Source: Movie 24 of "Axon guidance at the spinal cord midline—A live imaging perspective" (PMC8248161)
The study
The authors culture intact spinal cords from chicken embryos, ventral side down, and film single axons of dI1 commissural neurons at the ventral midline (the floor plate). In normal embryos these axons cross the floor plate, exit it and turn rostrally along its contralateral border.

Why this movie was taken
It tests whether the culture can be used to follow axons after a gene is knocked down. One side of the neural tube was electroporated in ovo at stage HH16 with a plasmid that, in dI1 neurons only (Math1 enhancer), expresses membrane-bound EGFP-F and a microRNA against Fzd3, a Wnt receptor. Labelled axons appear dark on a light background. Single panel, spinning-disk imaging at thoracic level; dashed line (drawn only at the bottom left) marks the floor plate exit site; rostral is up. Clock runs 0 to 48 h, about 15 min per frame. Scale bar 10 µm. Arrows and an asterisk are the authors' annotations.

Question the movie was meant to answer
How do dI1 axons with reduced Fzd3 behave at and beyond the floor plate exit site over time?

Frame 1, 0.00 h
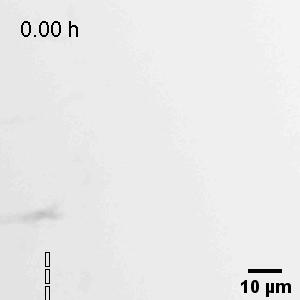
DI1 commissural neurons on one side of this intact chick spinal cord send axons ventrally and across the floor plate, whose cells provide both contact and secreted cues. In normal embryos, an axon that reaches the far border changes its responsiveness, leaves the floor plate and turns rostrally. In other work on chick, Wnts are not expressed in a gradient along the cord; Shh repels post-crossing axons and also induces the Wnt antagonist Sfrp1, which shapes a Wnt activity gradient (PMC5831768). Fzd3 carries the attractive Wnt signal, largely through planar cell polarity-type signalling, and its loss randomises rostrocaudal turning and leaves some axons stalled (PMC5154073). Here the Math1 enhancer restricts the microRNA against Fzd3 to dI1 neurons, so the floor plate should remain unmanipulated and errors would most simply reflect the axon's own reduced ability to read Wnt. Membrane-bound EGFP-F marks the axons carrying the construct, although it does not show how much Fzd3 remains in each.

At the start, one labelled axon has already crossed and its growth cone is at the exit site, with a forked tip reaching a few micrometres past the border. One prong tilts slightly rostrally, but this is exploration rather than a committed turn. A much fainter axon lies farther rostral, apparently still inside the floor plate. No labelled axon yet runs along the contralateral border, so the first arrivals are only now facing the rostral-or-caudal choice.

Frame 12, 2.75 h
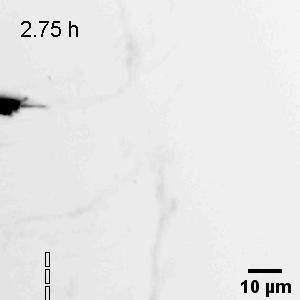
The first labelled dI1 axons are leaving the floor plate and steering rostrally, so Fzd3 knockdown has not blocked exit or the correct turn in them. The lead axon hesitated at the border for about half an hour, then by 1 h had grown out in an oblique rostral curve; by 2 h its growth cone was about 35 µm past the border with a rostral process. Its path stays in place, and a thickening near the bend at 2.25 h may be a follower growth cone using it as a track. Farther rostral, another axon extends 25–35 µm past the exit line on an oblique rostral course.

Two further axons already run longitudinally, in opposite directions. One must have crossed caudal to this field; it enters at about 2 h and advances rostrally about 30 µm in half an hour, so growth itself looks vigorous. The other entered from the rostral side at 2–2.25 h, its growth cone pointing caudally and its shaft trailing rostrally. It probably turned caudally out of view, which would be an error. Residual Fzd3 or Shh cues could explain the rostral turns.

A far brighter tip, probably the growth cone of a strongly expressing axon, has just arrived, its thin protrusion touching the exit border. If miRNA dose tracks EGFP-F, its choice may be the more telling one.

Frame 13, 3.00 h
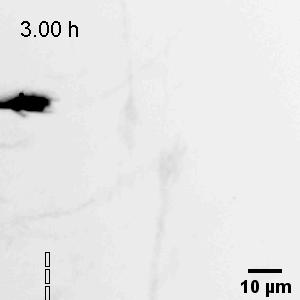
The strongly labelled dI1 growth cone has moved up to the floor plate exit site and not yet chosen a direction. Its body advanced about 9 µm in 15 minutes, filling the space its leading filopodium had probed and bringing its front to the border, so reduced Fzd3 has not visibly slowed its approach. The growth cone stays compact and points straight across. Two short protrusions now reach about 2–3 µm past the border, and a side filopodium on its caudal flank sits opposite a small knob on its rostral flank. Such two-sided sampling precedes normal turns too, so it is not yet an error.

Farther out, the axon that entered from the caudal side ends in a broader, splayed growth cone still directed rostrally, though it has gained little ground. The growth cone that entered from the rostral side, by contrast, ran about 18 µm caudally in these 15 minutes, its thin shaft stretching back out of the field rostrally. It passed over the transverse axons without pausing, so caudal growth is as vigorous as rostral growth here. Another faint tip is nearing the border inside the floor plate.

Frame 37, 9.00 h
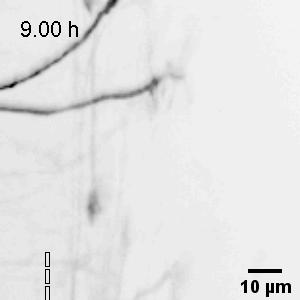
The dI1 axons now show mixed choices beyond the floor plate, as uneven loss of directional signalling would predict. The strongly labelled axon turned rostrally: by 4 h its growth cone, about 25 µm past the border, had both rostral and caudal protrusions, and by 5 h it had left the field rostrally. Bright EGFP-F therefore does not guarantee an error.

A second bright axon is less decisive. It crossed the border by 5.75 h, showed a splayed, two-lobed growth cone at 6 h, then continued straight outward instead of turning. By 8 h it probed both ways, and now its shaft ends 30–35 µm past the border in thin, divergent processes. It is probably stalled between directions.

Meanwhile, caudal growth continues on the longitudinal path. The first descending axon reached the field's caudal edge at about 4 h, a second crossed the field between 4.5 and 5.25 h, and a third has descended about 45 µm since 8.25 h, each with its shaft trailing rostrally. They advance at roughly 60 µm per hour, so their motility is intact. Their turns lie outside the field, so caudal misrouting is likely but not seen.

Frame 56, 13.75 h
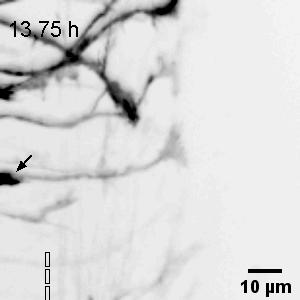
Reduced-Fzd3 dI1 axons still exit, but this field now contains a clear caudal misturn. A very bright growth cone, already angled caudally when it crossed the border at about 12.5 h, passed over the rostrally growing axons and turned more steeply caudal, advancing about 25 µm between 13 and 13.75 h. That speed points to faulty steering rather than weak motility, as expected if Wnt attraction is lost, although whether the direction will hold is open.

Other axons choose differently. Several follow the early rostral axon's path, probably using it as a scaffold, so some correct turns may be contact-guided. The stalled axon bent rostrally at its end by about 12 h but has hardly advanced. Another crossed the border by 11 h, showed a caudally splayed growth cone at 11.5 h, grew straight out, then curved rostrally about 35 µm from the border, its tip still two-sided: a delayed decision rather than a fixed error. A fainter axon has forked at the border.

The arrowed bright growth cone is still about 8 µm inside the floor plate, its choice ahead.

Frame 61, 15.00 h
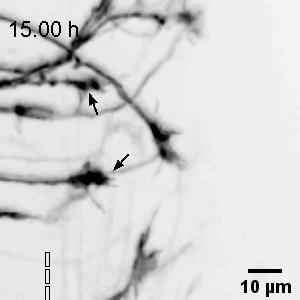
The arrowed dI1 growth cone crosses the floor plate exit without hesitating, then leaves the normal rostral turn undone. It passes the border by 14 h and now lies about 18 µm beyond it, still pointing straight out along an earlier axon. It fanned out at 14.75 h but has since gained little ground, with short protrusions on its rostral flank and a longer caudal filopodium: probably sampling both directions. A second arrowed axon likewise exits straight, about 15 µm so far. Exit machinery therefore seems intact while directional choice lags.

The misturned axon paused until about 14.25 h, spread its growth cone, then resumed obliquely outward and caudally, so its error persists. The delayed axon's growth cone narrowed into a caudal-pointing process at 14.5 h, so its rostral curve was probably provisional. Conversely, the stalled axon has resumed growing rostrally, and another entered from the caudal side heading rostrally. Such mixed outcomes suggest that lowered Fzd3 weakens directional bias rather than reversing it.

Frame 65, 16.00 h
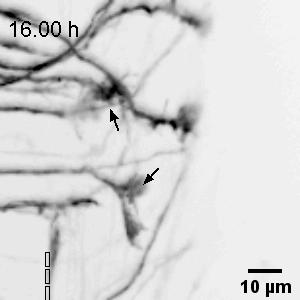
The lower arrowed dI1 axon is now exploring the rostrocaudal axis with two competing limbs. Its growth cone flattened by 15.25 h, sent out a caudal process at 15.5 h, and now the shaft bends caudally and forks: one fan stays at the bend, while another, about 15 µm more caudal, carries its own growth cone. The caudal limb seems to be winning but is not yet fixed.

The upper arrowed growth cone tilted caudally by 15.25 h, then spread against the misturned axon's shaft, so contact may now influence its choice. The misturned axon has swung from caudal to straight outward and sampled both ways, so its caudal error was less fixed than I said. Its present rostral fan may partly belong to the caudal-entering axon, which grew rostrally to meet it.

Another growth cone moves rostrally close to the exit border, while a fresh axon exits straight. Neighbours still differ, consistent with weakened directional bias, though unequal Fzd3 loss remains possible.

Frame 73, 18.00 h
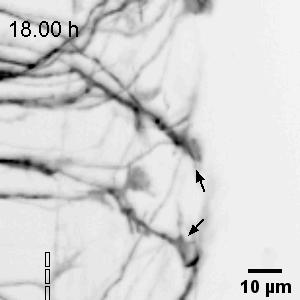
Both arrowed dI1 axons have kept growing outward and caudally without turning rostrally. The lower one resolved its fork within 15 minutes: the caudal limb took over and the rostral fan was lost. It then crossed a longitudinal axon and, by 17.25 h, had spread about 40 µm past the exit border, where outward progress stopped. A dark process now bends caudally there, beside a small rostral protrusion, but another axon had come up from the caudal side, so I cannot assign that bend with certainty.

The upper growth cone advanced about 30 µm along the earlier misturned axon, supporting contact guidance, then passed its bend. Its tip hooked caudally at 17.75 h and is broad again now. The misturned axon's end instead appears to extend rostrally, so its early caudal error was probably corrected.

Both growth cones stopped at a similar distance, perhaps at a lateral barrier that forces a choice. At the exit, another strongly labelled axon has just arrived.

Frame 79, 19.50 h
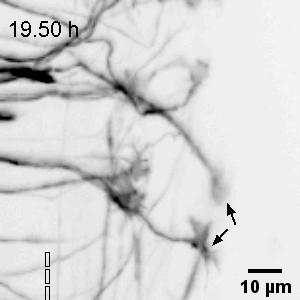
The upper arrowed dI1 axon is now extending caudally, while the lower one remains undecided. The upper growth cone drew together and stayed compact until 18.5 h, then advanced roughly 20 µm by 19 h and has held there since. About 10 µm of that gain was outward and the rest caudal, so my lateral barrier may deflect axons rather than stop them. Whether this caudal direction will hold is still open. The lower growth cone's dark caudal portion reached several micrometres farther by 18.75 h, then drew back, if it is the same axon; it now spreads rostral and caudal processes from one spot.

The strongly labelled newcomer crossed the border by 18.25 h and paused within about 10 µm of it, then after 18.5 h followed the lower axon's shaft and spread broadly at its old bend, again suggesting contact guidance. Beside it, a slower growth cone still probes rostrally. Meanwhile an axon from the caudal side passes rostrally through this crowd, and another curves rostrally near the upper bundle, so rostral growth is still possible. Two very bright axons are approaching the exit.

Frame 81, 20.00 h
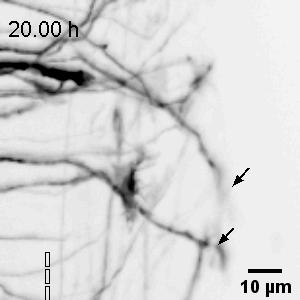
Both arrowed dI1 axons now lean caudally, but neither has made a sustained caudal run. The lower growth cone lost its rostral fan by 19.75 h; by 20 h a faint process several micrometres beyond its shaft points caudally, probably its own tip in a different focal plane. The upper growth cone splayed, with a brief inward filopodium, then faded with little net advance, so its caudal choice is holding rather than progressing.

The strongly labelled newcomer condensed at the lower axon's old bend, with a long rostral process and a caudal tuft; overlap with its slower neighbour obscures which axon owns each.

The brightest axon has exited straight, its tip advancing about 11 µm in half an hour toward the upper bundle. Nearby, the rostrally curving growth cone narrowed but barely moved, while a kinked shaft joining the bundle straightened within 15 minutes, probably under tension. Growth remains vigorous while direction stays unsettled.

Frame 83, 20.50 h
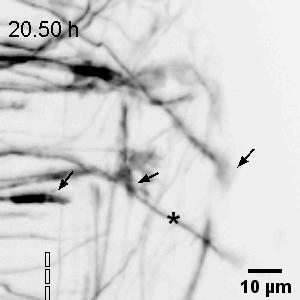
The dI1 axons keep growing, but their directions remain unstable. The lower arrowed axon did not hold its caudal lean: it extended obliquely outward and caudally, now about 12 µm past the longitudinal axon it crossed. Its shaft straightened, as expected if the growth cone pulls on it. The upper one shows no net gain: its faint caudal tip, longest at 20.25 h, is shorter now, through retraction or defocus.

Near the upper bundle, the rostral-pointing growth cone has been replaced by a faint arch hooking about 15 µm caudally. Probably the same axon reversed, though a thin neighbour could have made the arch; either way, its earlier rostral curve looks provisional.

At the lower bend, a rostral process lengthened about 9 µm after 20.25 h; ownership remains unclear. The brightest growth cone advanced quickly, then slowed on meeting the bundle. A newly arrowed bright axon crossed the border straight, gaining about 10 µm in 15 minutes, while a growth cone from the caudal side advanced rostrally. Exit and motility thus remain robust despite unreliable turning.

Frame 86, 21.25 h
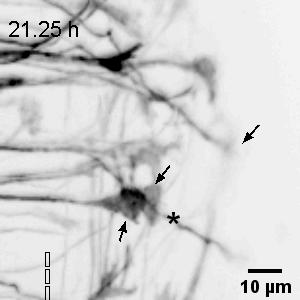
A newly exiting dI1 axon has caught up with the strongly labelled newcomer, and contact now seems to shape both. Its growth cone advanced about 16 µm by 20.75 h and flattened into a fan, then slowed once it met the newcomer by 21 h; the two now overlap. The newcomer slid about 8 µm outward and caudally along the asterisked axon. The long rostral process beside it vanished by 21 h, either withdrawn or carried on by a passing axon.

The upper arrowed axon has lost roughly 10 µm of its caudal tip, so its caudal direction was never fixed. The brightest growth cone stopped at the bundle and by 21.25 h had sent an 8–10 µm process rostrally. Beyond it, the arch has resolved into an outward shaft whose growth cone again reaches caudally. A strongly labelled axon from the caudal side entered the field by 20.75 h and has pushed about 15 µm rostrally, so already-longitudinal growth runs smoothly while newly exited axons keep sampling directions.

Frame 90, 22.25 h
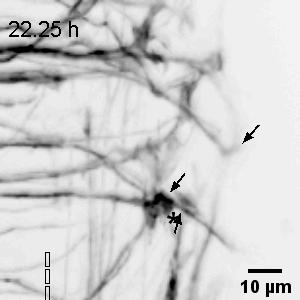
The newly exiting dI1 axon has overtaken the stalled newcomer, so the contact I invoked at 21.25 h delayed it only briefly. Overlap obscures ownership, but following the authors' arrows, its growth cone squeezed through the contact zone by 22 h and now leads along the asterisked axon, about 16 µm gained in the hour. The newcomer moved only about 5 µm and stays compact. This suggests the older shaft is a permissive track, although it leads outward and caudally.

Rostral growth persists nearby. An axon from the caudal side reached this crowd by 21.75 h, and another near the exit border advanced about 30 µm rostrally in the last half hour. A thin process from beside the newcomer also grew rostrally and has crossed the upper arrowed axon.

The brightest growth cone splayed, then by 22 h separated into a rostral limb and an outward one, either a fork or two axons. The outermost growth cone lost its caudal process, while the upper arrowed axon barely advanced, its faint tip now hooking slightly rostrally. Direction remains weakly biased.

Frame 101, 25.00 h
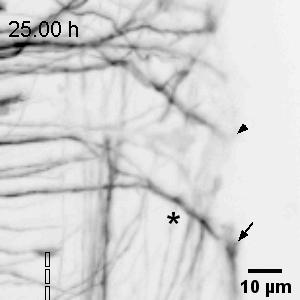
The newly exiting dI1 axon has now made a sustained caudal turn, the clearest steering error so far, and the strongly labelled newcomer is following it. Following the authors' arrows, the leader advanced about 12 µm along the asterisked track by 22.75 h, fanned out about 54 µm past the exit border, then bent caudally by 23.5 h and left the field around 24 h. The newcomer waited until 23.25 h, gained about 17 µm by 24 h, paused, and is now entering the same bend. Its choice is probably contact-guided, so these two errors are not independent.

The upper arrowed axon has lost its hooked tip and stays stalled. A strongly labelled upper growth cone also halted about 50 µm out, strengthening the idea of a lateral boundary that forces turning or arrest.

Meanwhile an axon from the caudal side ran rostrally about 37 µm between 24 and 25 h. The tissue therefore still supports rostral growth, which points to the misturning axons' own reading of direction.

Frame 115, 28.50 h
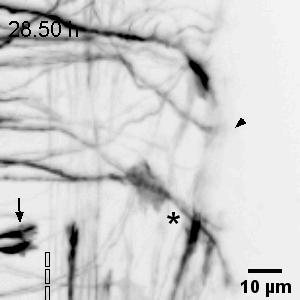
Some of the most strongly labelled dI1 axons are now exiting, and one has tilted caudally without an evident track to copy. The uppermost growth cone crossed the border by 25.5 h, probed rostrally between 26.75 and 27.25 h with almost no progress, then surged about 20 µm. At 28 h it held a rostral fan and a caudal limb about 45–50 µm out; within 30 minutes the fan was gone and the growth cone had condensed caudally. This fits a lateral boundary that forces a choice, but after only half an hour the caudal lean could be another round of sampling.

The newcomer is the firmer error: it completed its caudal turn and left the field by about 25.75 h. Another very bright axon exited near 27 h, joined the asterisked track by 28 h and spread over it, so guidance by neighbours continues. The arrowhead axon remains stalled.

Two equally bright axons enter rostrally from the caudal side, so strong EGFP-F still does not predict direction. Two arrowed growth cones, or one forked tip, now approach the border.

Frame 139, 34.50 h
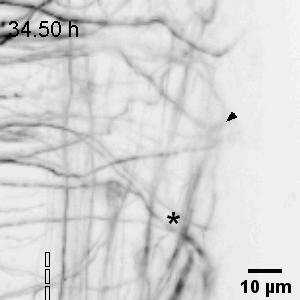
The arrowed dI1 growth cone has misturned caudally after joining the asterisked track. By 29.5 h it was about 25 µm past the border, flattened with rostral, caudal and outward processes. It met the track by 30.25 h, about 42 µm out, followed it caudally by 31.5 h and was at the field's caudal edge by 32.5 h. Its rostral sampling did not produce a rostral turn, so contact probably tipped a weakly biased choice. Only one shaft is evident behind it, which favours a forked tip at 28.5 h.

The uppermost axon did not keep its caudal lean: the caudal limb was withdrawn after 29 h, by 29.5 h its tip had hooked outward and slightly rostrally, and it has since made little progress. The very bright follower also left the track, reaching the stalled arrowhead axon's tip by 30.5 h and then stalling too, so older shafts bias rather than dictate direction.

Meanwhile, an axon from the caudal side ran rostrally at nearly 50 µm per hour between 28.75 and 29.5 h. A fresh growth cone now spreads at the track's old bend, its choice still open.

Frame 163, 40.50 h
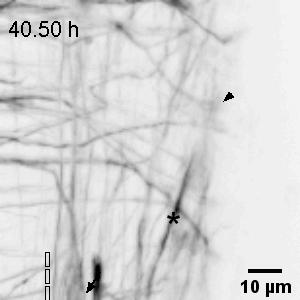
Two strongly labelled dI1 axons that exited close together chose opposite directions. The arrowed one made the most direct caudal error yet, turning at the floor plate exit rather than farther out or along the asterisked track. From 38.5 h its long growth cone dwelled just inside the border; by 39.5 h it was at the border with processes spread along the rostrocaudal axis, including clearly rostral ones. Within the next hour it ran roughly 35 µm caudally, leaving a sharply bent shaft. A lateral boundary is therefore not needed to force the choice.

Its neighbour, which crossed the border at about 37.5 h, followed an older shaft toward the asterisked track. It spread along the rostrocaudal axis about 32 µm out at 38.25 h, then left the track and ran about 25 µm rostrally by 39 h. Correct turning thus persists late and can override a caudally leading scaffold. Such divergence fits weakened Fzd3-dependent bias, or unequal knockdown.

Several strongly labelled growth cones from the caudal side passed rostrally close to the same border, so this path supports growth both ways. Another growth cone left the upper bundle after 36.5 h and grew obliquely outward and caudally, probably along older shafts. The arrowhead and uppermost axons remain stalled, apart from tissue drift.

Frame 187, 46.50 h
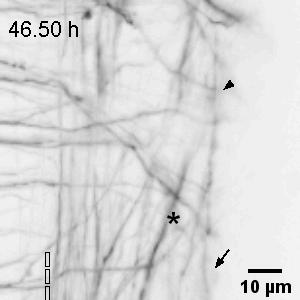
One more arrowed dI1 axon exits normally and then appears to misturn caudally, this time after a fast, direct run outward. At 44.5 h its growth cone was inside the floor plate, near the border; by 45.5 h the authors' arrow places it at the asterisked crossing, roughly 40 µm on. A thin older shaft already lay on this path, so it probably served as a track. By 46.5 h the arrow marks it about 20 µm farther caudal along the lateral edge, though only a faint process is visible there.

Rostral growth stays equally strong: a bright axon from the caudal side ran about 65 µm rostrally between 43.75 and 45.25 h, crossing the asterisked track. At the upper bundle, a growth cone extended caudally at 41.5–42 h as far as the arrowhead axon's tip, then was lost from view. A very bright one then pushed outward to about 60 µm past the border by 43 h before stalling, so the lateral limit is not absolute.

The outer end of the oblique track hooked caudally by 42.5 h but later shortened to a compact tip, probably a withdrawn branch, although a crossing axon obscures ownership. The arrowhead axon has only drifted with the tissue, so its stall looks lasting.

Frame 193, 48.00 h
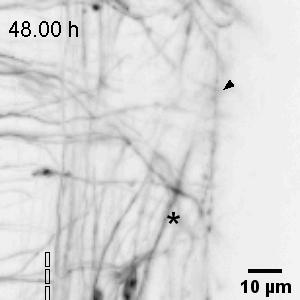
The last arrowed dI1 axon has probably sustained its caudal error: the authors' arrow moves about 6 µm farther along the lateral edge by 47 h, close to the field's caudal limit, but no distinct growth cone can be resolved there. A strongly labelled growth cone has meanwhile crossed to the exit site, gaining roughly 9 µm in the final 15 minutes, and already sends a leading process several micrometres past the border. It follows the older shaft beneath it, probably a track, and its choice remains open.

From the caudal side, another strongly labelled growth cone, probably heading rostrally, has fanned out against the transverse and asterisked axons. The oblique track again curves caudally at its outer end, while the arrowhead axon shows no turn. Along the lateral edge, thin longitudinal axons have become beaded since about 46.75 h, possibly early degeneration in an ageing culture.

After 48 h, crossing, exit and motility persist while direction varies between stalls, caudal errors and rostral growth. Weakened Wnt-dependent bias, reinforced by contact with earlier axons, fits best, although this movie alone includes no control and cannot exclude uneven knockdown.

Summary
Commissural dI1 axons cross the floor plate, exit on its far side and normally turn rostrally. In other work, Fzd3 lets growth cones read Wnt attraction for that turn, and its loss in mouse and chick randomises rostrocaudal direction and stalls some axons (PMC5154073). Here, axons expressing Fzd3 microRNA still grew, crossed and exited throughout 48 h, but chose direction unreliably. The first visible axon reached the border at 0 h and curved rostrally by 1 h. Between 2 and 9.25 h three growth cones entered from the rostral side and ran caudally at about 60 µm per hour, their turns unseen. From about 6 h, others grew straight out, probed both ways or stalled; one caudal misturn at 13–14 h was probably corrected later. Two arrowed axons grew straight out at 15 h and leaned caudally by 20 h without a sustained run; one then stalled. Caudal turns followed at 23.5–24 h, 25–25.75 h, 31.5–32.5 h, 39.5–40.5 h and, mainly by annotation, 46.5–47 h, several along older shafts. Yet a strongly labelled axon left the asterisked track and turned rostrally at 38.5–39 h, and axons entering from the caudal side ran rostrally throughout. Weakened directional bias, rather than reversal, fits best.

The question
The movie answers this partly. Labelled axons passed the exit site without a general block, and then varied: some turned rostrally (1–5 h, 38.5–39 h), others extended straight out and sampled both directions (15–20 h), stalled tens of micrometres beyond the border (arrowhead, 23–48 h) or turned caudally (from 23.5 h). The 39.5–40.5 h turn, made at the exit itself, is the most direct error. In the paper's control-microRNA movie (Movie 26), growth cones also splay rostrally and caudally, fork briefly and run tens of micrometres outward, but the axons then bend rostrally, and I saw no sustained caudal turn in the frames sampled. Two-sided sampling and long outward runs are therefore not errors in themselves; persistent caudal growth and lasting stalls are. The culture clearly lets one follow single axons after knockdown. Without a Fzd3 measurement, a rescue or counts across embryos, however, the errors cannot be firmly attributed to Fzd3 loss or given a frequency. Crowding and exits from the field leave some identities and fates uncertain.

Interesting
First, misrouted axons may recruit followers. Growth cones followed the asterisked track caudally at 22–25 h and 30.25–32.5 h, although one left it and stalled and another left it and turned rostrally. Contact guidance is likely (moderate confidence), but shared substrate cues could also explain it. Laser-ablate the pioneer before followers arrive, or label pioneer and follower differently and perturb adhesion molecules.

Second, several growth cones stopped or bent 40–55 µm beyond the border, where longitudinal axons later lie along the lateral edge. A tissue boundary or existing unlabelled tract could deflect them (low confidence, since one bright growth cone reached about 60 µm at 43 h); the limit of the focal volume is an alternative. Deeper stacks and laminin or axon staining would distinguish these.

Third, axons already running longitudinally grew fast and straight in both directions, at roughly 40–60 µm per hour, while newly exited neighbours wavered. Direction may be stabilised once an axon is longitudinal, whether the choice was right or wrong, or rostral runners may retain more Fzd3 (low confidence). Quantify Fzd3 in individually tracked axons, and acutely block Wnt before or after turning.

